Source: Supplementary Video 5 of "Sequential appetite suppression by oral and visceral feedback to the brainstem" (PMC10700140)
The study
The authors record and manipulate two cell types, PRLH and GCG neurons, in the caudal nucleus of the solitary tract (cNTS, in the brainstem) of awake mice, to learn how signals generated during eating are represented there and used to control feeding.

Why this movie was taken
It belongs to the setting up of single-cell imaging in the cNTS of awake mice, and is one of three movies made with the animal held in different ways (freely moving, head-fixed, head-fixed with the body restrained). This one is labelled "Head-fixed". Prlh-Cre mice express the calcium indicator GCaMP6s in PRLH neurons (brighter when calcium rises), viewed with a head-mounted miniature microscope through an implanted GRIN lens 0.5 mm in diameter. Single grey-scale panel. Acquisition was at 20 Hz; the playback speed, any processing of this clip and a scale bar are not given. No stimulus is stated for this clip.

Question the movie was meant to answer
In an awake mouse held by the head only, how does the imaged field behave over time, and is it suitable for following individual neurons?

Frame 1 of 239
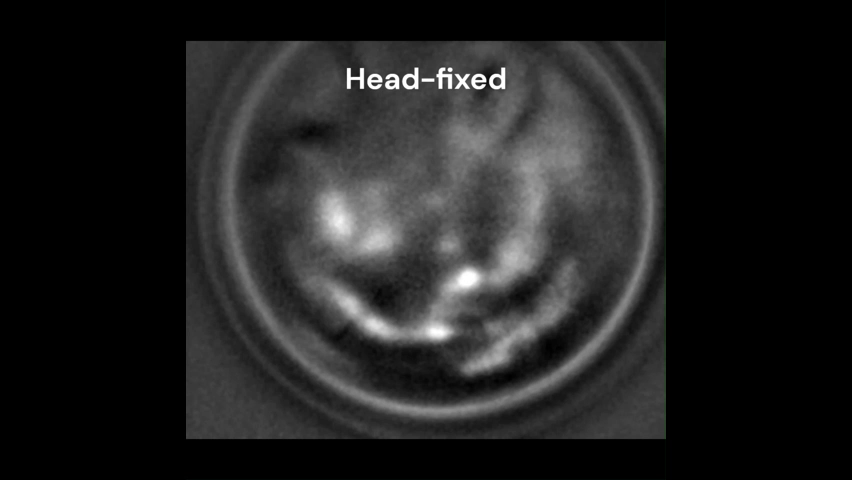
PRLH neurons lie in the caudal nucleus of the solitary tract, the brainstem area where vagal afferents from the gut, and indirectly taste and other mouth signals, reach circuits that control feeding. When such a neuron fires, calcium enters through voltage-gated channels and binds GCaMP6s, which brightens within a fraction of a second and fades over about a second or more, so fluorescence is a slow, smoothed report of spiking. This brainstem region sits close to the flexible junction of skull and neck, so posture, swallowing, breathing and pulse can probably shift it beneath a lens fixed to the skull. The clip asks whether holding only the head keeps the tissue still enough to follow single cells.

At this moment, a few compact bright spots within the lens are probably PRLH cell bodies, the sharpest lying on a fainter strand. The broader curved bands are more likely out-of-focus cells and neuropil merged together, and the dark gaps between them could be blood vessels or unlabelled tissue. One frame cannot say which cells are active: a bright cell may have high calcium, more indicator or better focus. The test is whether cells brighten independently in place, or whether the whole pattern shifts or blurs together.

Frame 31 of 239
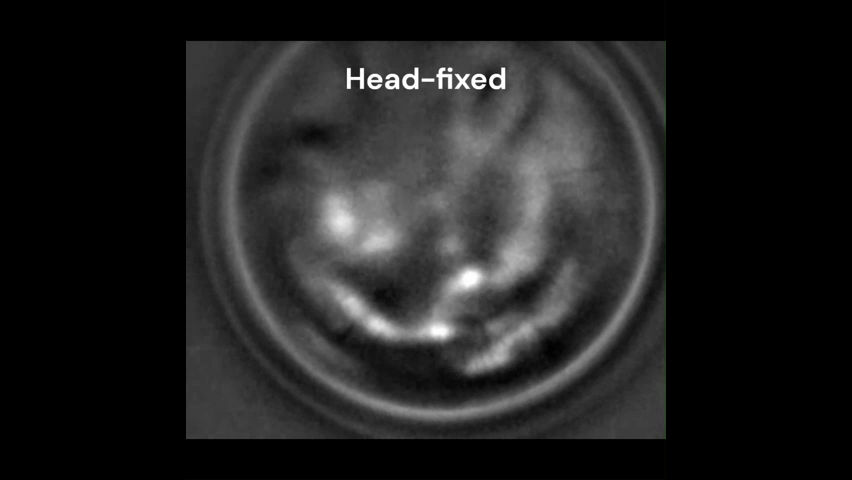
The PRLH field stays nearly still over this stretch, and no cell shows a clear calcium transient. The brightest cell, its neighbour along the strand and the left-hand pair keep their relative brightness, with none flaring and decaying in place. The neurons may be quiet or firing steadily: GCaMP6s reports changes best, so constant brightness cannot separate the two.

What changes is small and shared. The bright cells end displaced by a small fraction of a cell's width, and the lens rim shifts slightly too, so part of this is probably the microscope moving against the lens. The left-hand pair seems to move a little more than the brightest cell, hinting at slight brainstem deformation. The swelling beside the brightest cell softens slightly, which a small focus change would explain as well as a fall in calcium. So far each bright cell could be followed, but the interval is too short to include much body movement.

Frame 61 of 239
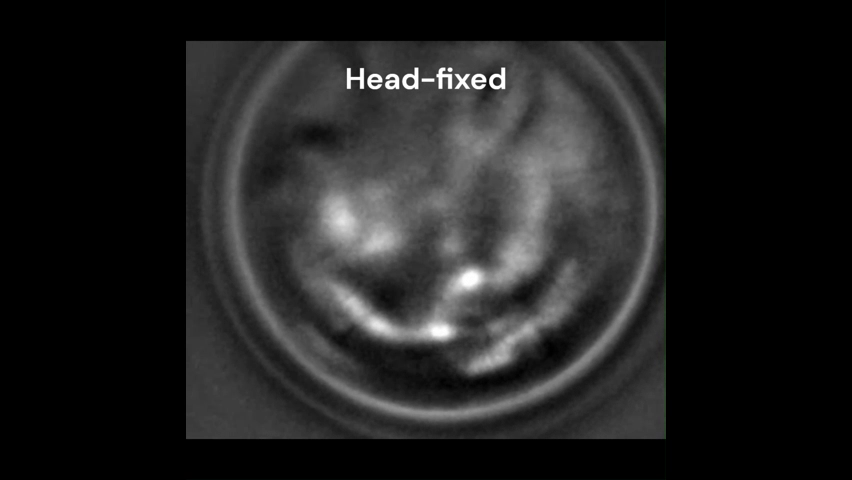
The PRLH neurons again show no clear calcium transient, and the tissue holds its place: the brightest cell, its neighbour on the strand and the banded structure near the lens edge keep their positions relative to one another. The brightest cell looks close to white, so a modest further rise in its calcium could be hidden.

The one slight trend is in the left-hand pair, which ends a little dimmer and softer while the two strand cells stay crisp. A fall in calcium in those neurons could do this, but the loss of edge sharpness fits a small local change in depth at least as well, as if the brainstem tilted or deformed slightly beneath the lens. The strand cells' steadiness argues against dimming of the whole field. Holding the head is thus enough to keep these cells identifiable during a quiet stretch, but no large displacement has yet tested it.

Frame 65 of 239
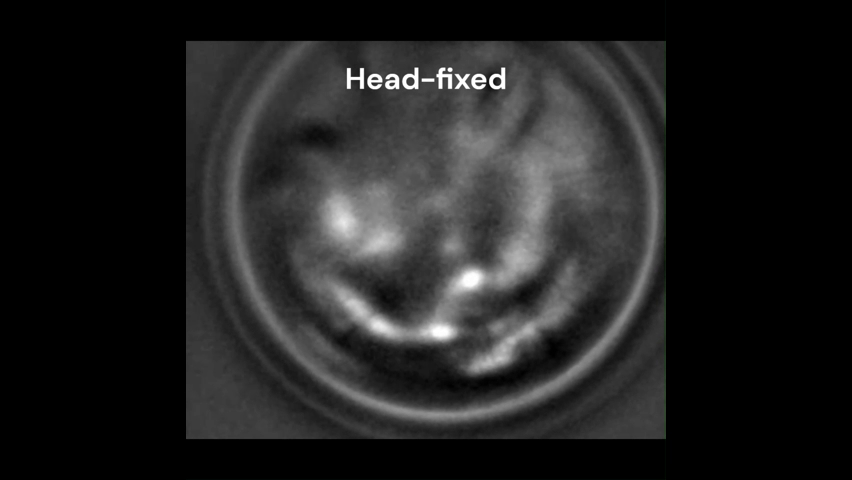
The PRLH field does not visibly change here. The two strand cells, the left-hand pair and the banded structure near the lens edge keep their arrangement and sharpness, and the cells and lens rim shift together by only about a twentieth of a cell's width. No neuron brightens on its own in place, so there is no sign of a new calcium transient.

The interval says very little about firing. The video holds each camera image for several frames, and this stretch contains just one change of image, nominally 0.05 s at the stated 20 Hz. That is too short for more than the start of a GCaMP6s rise, and shorter than a breath, so the stillness shows image-to-image stability without testing the tissue against posture changes or swallowing.

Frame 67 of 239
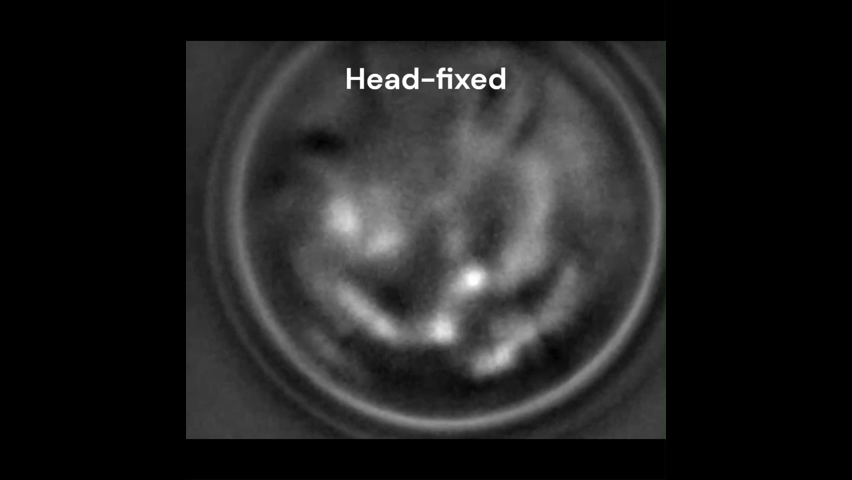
The brainstem tissue abruptly shifts relative to the lens, the first clear movement in this clip. The lens rim drops by about two fifths of a cell's width while the brightest PRLH cell and left-hand pair move slightly sideways and the lower strand cell rises a little. Tissue and lens therefore no longer move as one, although microscope tilt could contribute.

The focus changes too: separate spots in the left band merge into a smooth streak, the lower strand cell becomes rounder, softer and dimmer, and part of the band near the lens edge brightens. All of this arrives in a single change of camera image, nominally 0.05 s at 20 Hz, too fast for normal GCaMP6s decay, and many structures change together with the shift. Depth change or tilt is more likely than calcium, probably driven by a body movement, swallow or breath. The main cells remain identifiable, but their brightness at this moment is unreliable as a measure of firing.

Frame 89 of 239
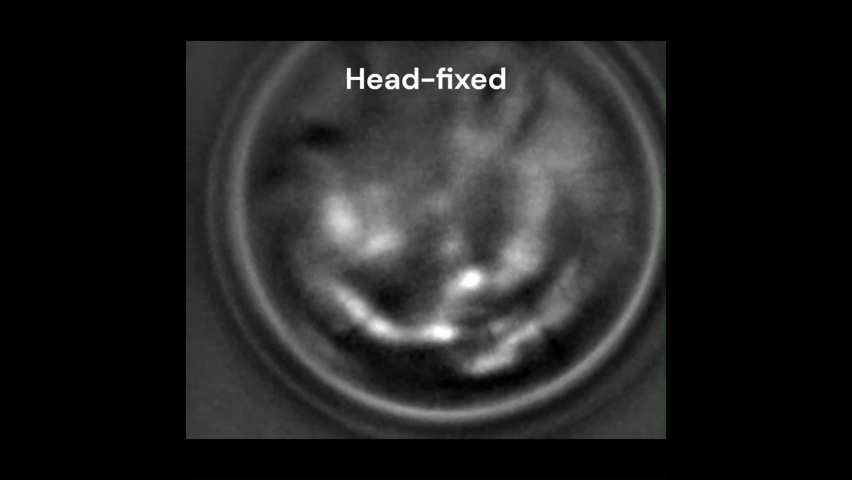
The brainstem tissue settles back after its jolt, returning towards the depth and position it held before, so the shift was brief and largely reversible. The lens rim rises by about two fifths of a cell's width while the lower strand cell moves slightly down. That cell regains its compact, elongated shape first, then the merged left band separates into spots again and a faint spot above the brightest cell becomes distinct. Sharpness is back within two changes of camera image, nominally about 0.1 s at 20 Hz. The cells then barely move, although the rim creeps a little further up and does not return sideways.

The strand cells and left band brighten as they sharpen, together with the rim's return, which supports refocusing over a shared calcium rise. The left-hand pair stays soft, so it probably lies at a different depth. No neuron shows a separate calcium transient in the settled stretch. Single cells can therefore be found again after a movement, but brightness during it would need correcting or excluding.

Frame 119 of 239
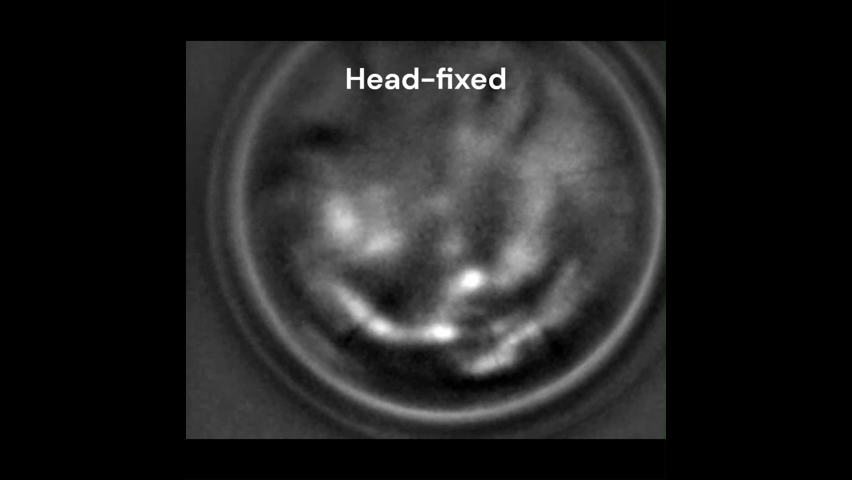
The brainstem makes a second, milder jolt in the middle of this stretch and recovers at once. By frame 107 the lens rim has moved sideways and down by about a quarter of a cell's width each way, the left band blurs and the lower strand cell rounds and rises slightly. At the next camera image, frame 109, the strand cells and left band are sharp again. This is the first jolt in miniature, so the tissue probably repeats a similar change in depth or tilt. Before and after it, the PRLH cells keep their shape, brightness and spacing, and the left-hand pair ends only slightly displaced.

No neuron shows a calcium transient that is separate from the movement. If the distinct images are successive 20 Hz samples, the stretch lasts only about 0.5 s, enough for several heartbeats and perhaps one or two breaths. The steady images suggest the pulse moves this tissue very little, but a breath, swallow or limb movement could each have caused the jolt. The time is also too short to say whether the cells are quiet or firing steadily.

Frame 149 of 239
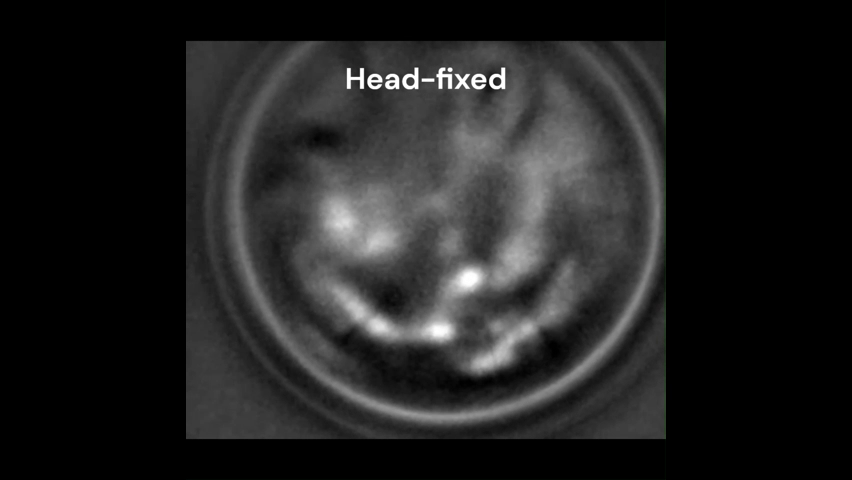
The PRLH cells stay settled for most of this stretch, then the brainstem begins to waver. At frame 139 the lower strand cell and left band soften for one camera image. At frame 143 the cells and the lens rim move sideways together by about a tenth of a cell's width, return by frame 145, and move again at the end. The two strand cells and the band near the lens edge keep their order and spacing, so each can still be recognised.

Because the rim moves with the cells, much of this is probably slight microscope movement against the lens. The softening of the left band and lower strand cell comes and goes with it, which a small depth change or tilt explains better than falling calcium. No cell brightens and decays on its own, although the interval is nominally only about 0.5 s at 20 Hz. Movement this small and shared should be correctable by aligning frames, though alignment cannot restore lost focus.

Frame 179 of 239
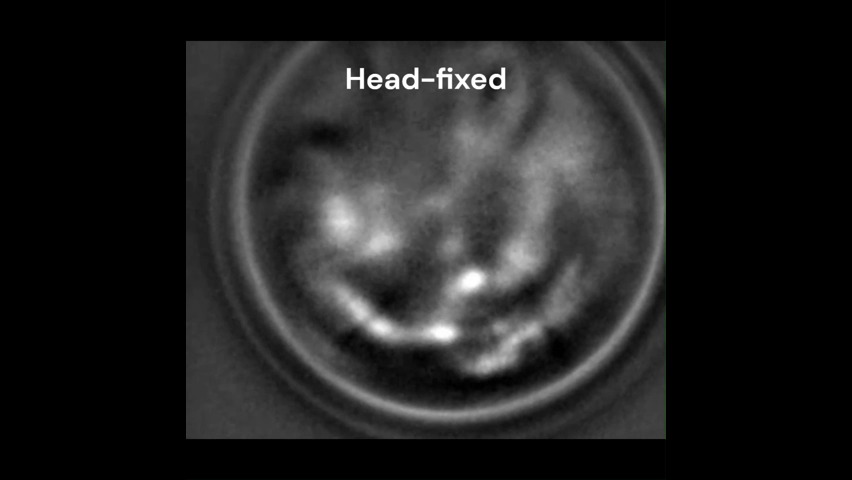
The brainstem tissue wavers more strongly in position and depth, and no PRLH neuron shows a separate calcium transient. The strand cells swing back and forth by about a fifth of a cell's width, mostly along with the lens rim. The lower strand cell alternates between a softer, rounder shape and a crisper, elongated one, with the left band softening and sharpening alongside it. The deepest blur, at frame 161, comes close to that of the first jolt, and two changes of camera image later, by frame 167, both structures are crisp again. Shared, reversible changes in sharpness fit focus better than firing. Breathing could produce such a back-and-forth, but no regular rhythm is established here.

By the end, the strand cells have moved sideways by about a tenth of a cell's width and the rim about twice as far the same way, while vertically the cells sink slightly as the rim rises. The left-hand pair moves less than the lower strand cell. The motion is therefore not purely shared, and slight tissue deformation probably adds to microscope movement. Every main cell stays identifiable, but whole-frame alignment alone may leave small, false brightness changes in individual cells.

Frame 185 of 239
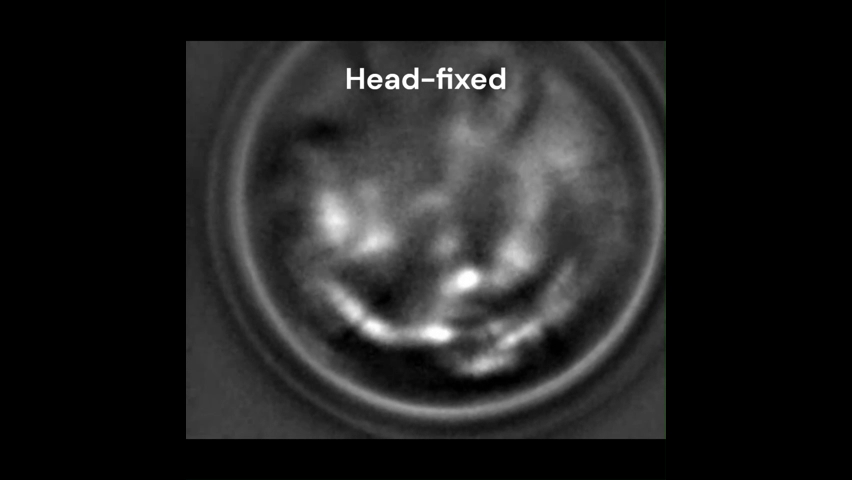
The brainstem tissue slips sideways beneath the lens again, this time without the blurring of the earlier jolt. The two strand cells, the left-hand pair and the left band all move the same way by about a quarter of a cell's width, nearly all of it in one change of camera image, nominally 0.05 s at 20 Hz. The lens rim moves the same way but only about half as far, so microscope movement alone does not explain it. The left-hand pair also rises a little while the lower strand cell does not, suggesting slight rotation or stretch of the tissue.

The whole field ends slightly sharper: the left-hand pair brightens and separates, the lower strand cell tightens and the band near the lens edge is more clearly split. Sharpening shared by so many structures, arriving with a shift, fits a small depth change better than a joint calcium rise. A small posture change or swallow could drive such a step. Because focus survives, alignment should correct most of this shift.

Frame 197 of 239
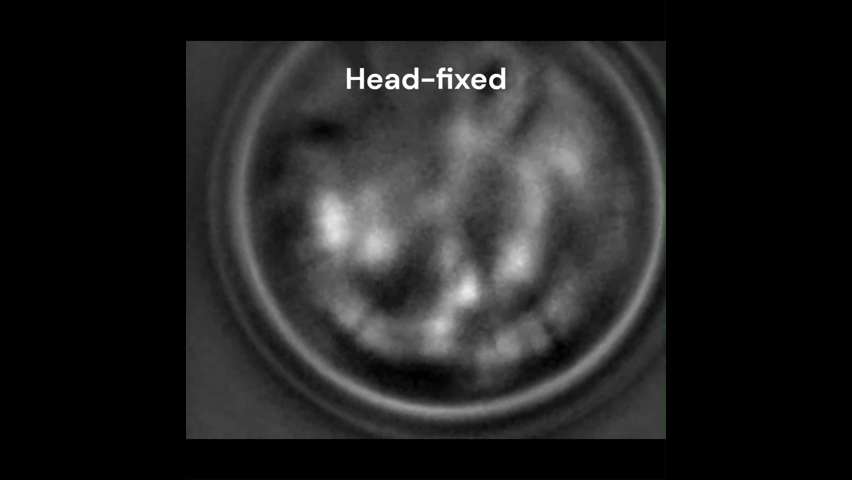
The brainstem suddenly moves in depth or tilts beneath the lens, the largest displacement so far. At first the PRLH field only wavers, with the left-hand pair softening and the split band near the lens edge merging. Then, in one change of camera image, nominally 0.05 s at 20 Hz, the left band and lens-edge band fade into blur, while the left-hand pair and the swelling beside the brightest cell hold or slightly gain brightness and become rounder.

In that same step the brightest cell drops toward the lower strand cell by roughly half a cell's width or more, and the strand between them brightens. The lens rim rises by about a third of a cell's width, so tissue and lens move in opposite directions and microscope movement alone cannot explain it. Opposite changes in different cells fit a new focal plane; the loss is also too fast for GCaMP6s decay, although some firing could be hidden. A posture change or swallow is probable. In-plane alignment cannot repair this, and the lower strand cell's identity is now uncertain.

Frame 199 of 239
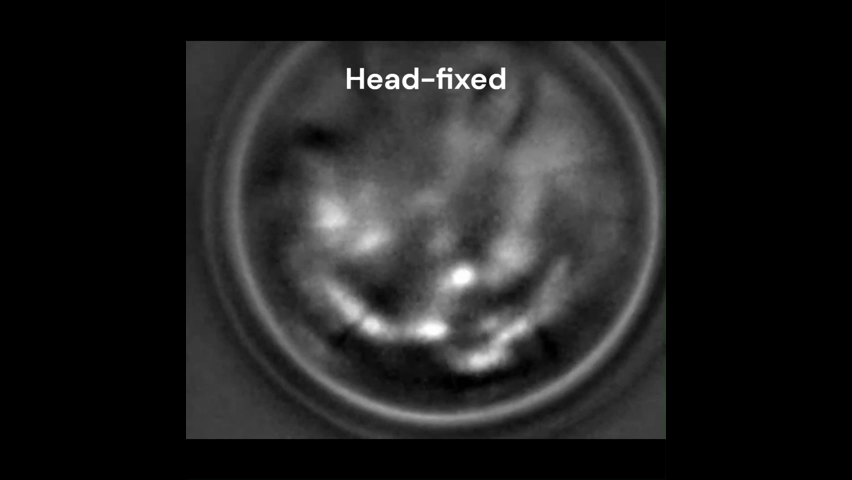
The brainstem rebounds at once towards its earlier focal plane, reversing the large displacement in the very next camera image, nominally 0.05 s later at 20 Hz. The brightest PRLH cell rises by more than half a cell's width and becomes round and compact again. The lower strand cell regains its bright, elongated shape at the end of the left band, so its identity, uncertain a moment ago, is probably recovered.

The left band and lens-edge band sharpen together, while the left-hand pair and the swelling beside the brightest cell dim slightly. GCaMP6s could begin to rise this fast, so speed alone does not exclude firing, but these opposite changes mirror the previous ones and fit refocusing better. The lens rim and cells share a sideways shift, yet the rim drops as the brightest cell rises, so microscope movement alone is insufficient. So brief a jerk fits a twitch, swallow or quick postural movement better than a sustained posture change.

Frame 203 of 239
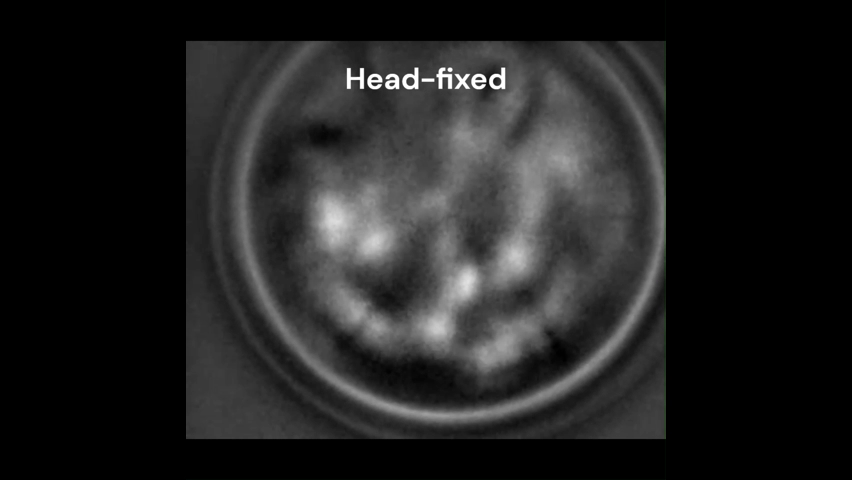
The brainstem swings out of its resting focal plane again, repeating much of the displacement it reversed in the previous camera image. In one change of image, nominally 0.05 s at 20 Hz, the brightest PRLH cell drops toward the lower strand cell by roughly a quarter of its width, dims and stretches along the strand. The lower strand cell loses its compact shape, and the left and lens-edge bands blur, while the left-hand pair and the swelling beside the brightest cell stay bright, round and separate.

This resembles the earlier pattern, so the tissue probably follows a similar path in depth or tilt. GCaMP6s normally fades too slowly for falling calcium to be the main cause of the dimming. The lens rim shifts sideways as well, by about a third of a cell's width, so the microscope also moves. Two excursions so close together suggest a bout of body movement, such as struggling, more than the isolated twitch or swallow I favoured earlier.

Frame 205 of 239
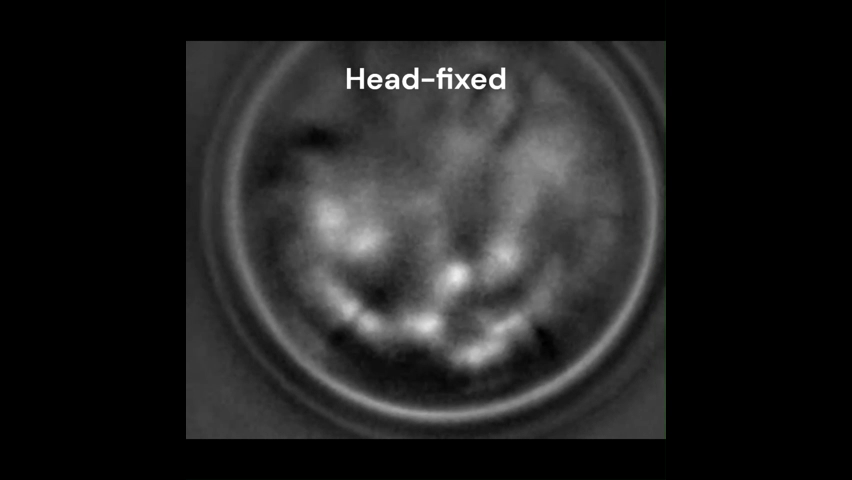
The brainstem only partly recovers, and most of the PRLH field stays out of focus. The brightest cell rises by about a quarter of its width and becomes rounder, and the left and lens-edge bands begin to resolve, but the strand cells remain dim and soft compared with the last sharp image. The left-hand pair softens and dims as the bands gain detail, so a change of focal plane again explains the brightness changes better than firing.

The lens rim and the strand cells shift the same way by about two fifths of a cell's width, so much of the sideways motion is probably the microscope moving against the lens. The left-hand pair moves less, suggesting some tissue tilt or stretch. All this comes in one change of camera image, nominally 0.05 s at 20 Hz. Because the tissue does not rebound fully this time, the disturbance outlasts a single jerk, as a bout of struggling would. The cells can be recognised, but their traces through it are unreliable.

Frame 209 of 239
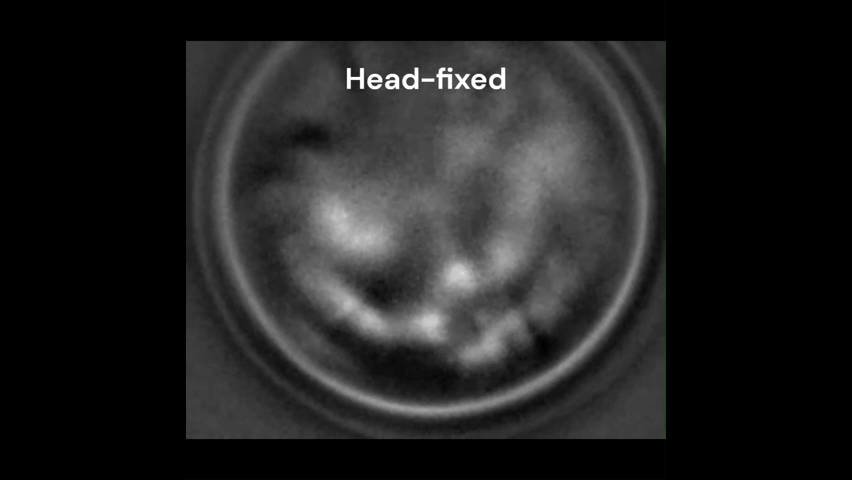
The brainstem stays out of focus and shifts again, now in a different way. The lens rim moves one way by nearly half a cell's width and upward by about a quarter, while the brightest and lower strand cells move a smaller distance the other way, so tissue and lens slide past each other.

The left-hand pair merges into one soft patch and the left band into a streak, while the brightest cell and the swelling beside it dim and a faint patch beyond the lens-edge band becomes plainer. In the first large excursion the pair stayed distinct as the band blurred. Now both are blurred, so the single repeatable path I proposed looks too simple; a new direction of tilt or depth is likely, perhaps with motion blur.

This is the third defocused camera image in a row, nominally spanning about 0.1 s at 20 Hz. A sustained bout of body movement, such as struggling, fits this better than separate twitches, although the body is not shown. So many structures dim and soften together that firing cannot be read here.

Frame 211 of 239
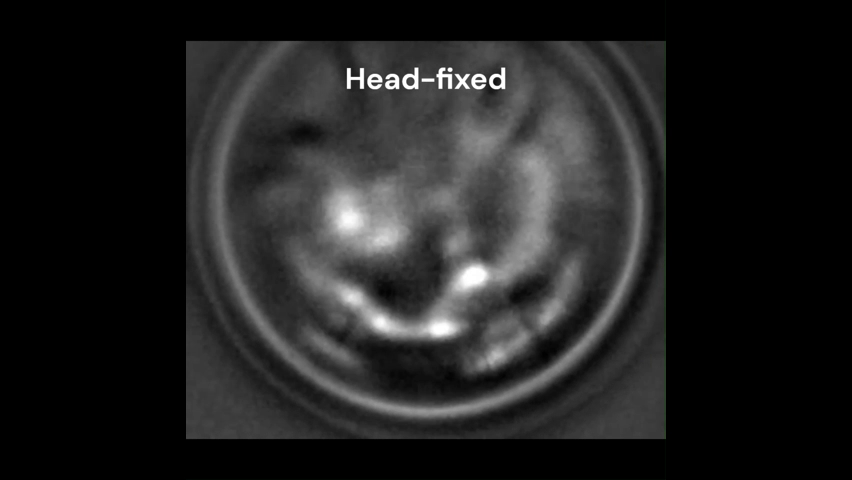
The brainstem comes back into focus, ending three blurred images, and slides beneath the lens as it does. The brightest PRLH cell, the lower strand cell and the left-hand pair all move the same way by about half a cell's width, while the lens rim moves about a fifth of a width the opposite way. Microscope movement alone therefore cannot explain the shift.

Nearly every structure sharpens together: the strand cells become compact and brighter, the left band resolves into spots, and the left-hand pair separates again. The tissue does not return to its old plane, however. The swelling beside the brightest cell fades into its band, a streak appears near the lens rim, and the lens-edge band splits into segments, as expected if the tissue has settled at another depth or tilt.

The change comes in one camera image. GCaMP6s could begin to rise this quickly, and the near-white strand cells could hide such a rise, but shared sharpening with a slide makes refocusing likelier. The cells are recoverable again, though this bout leaves few usable images.

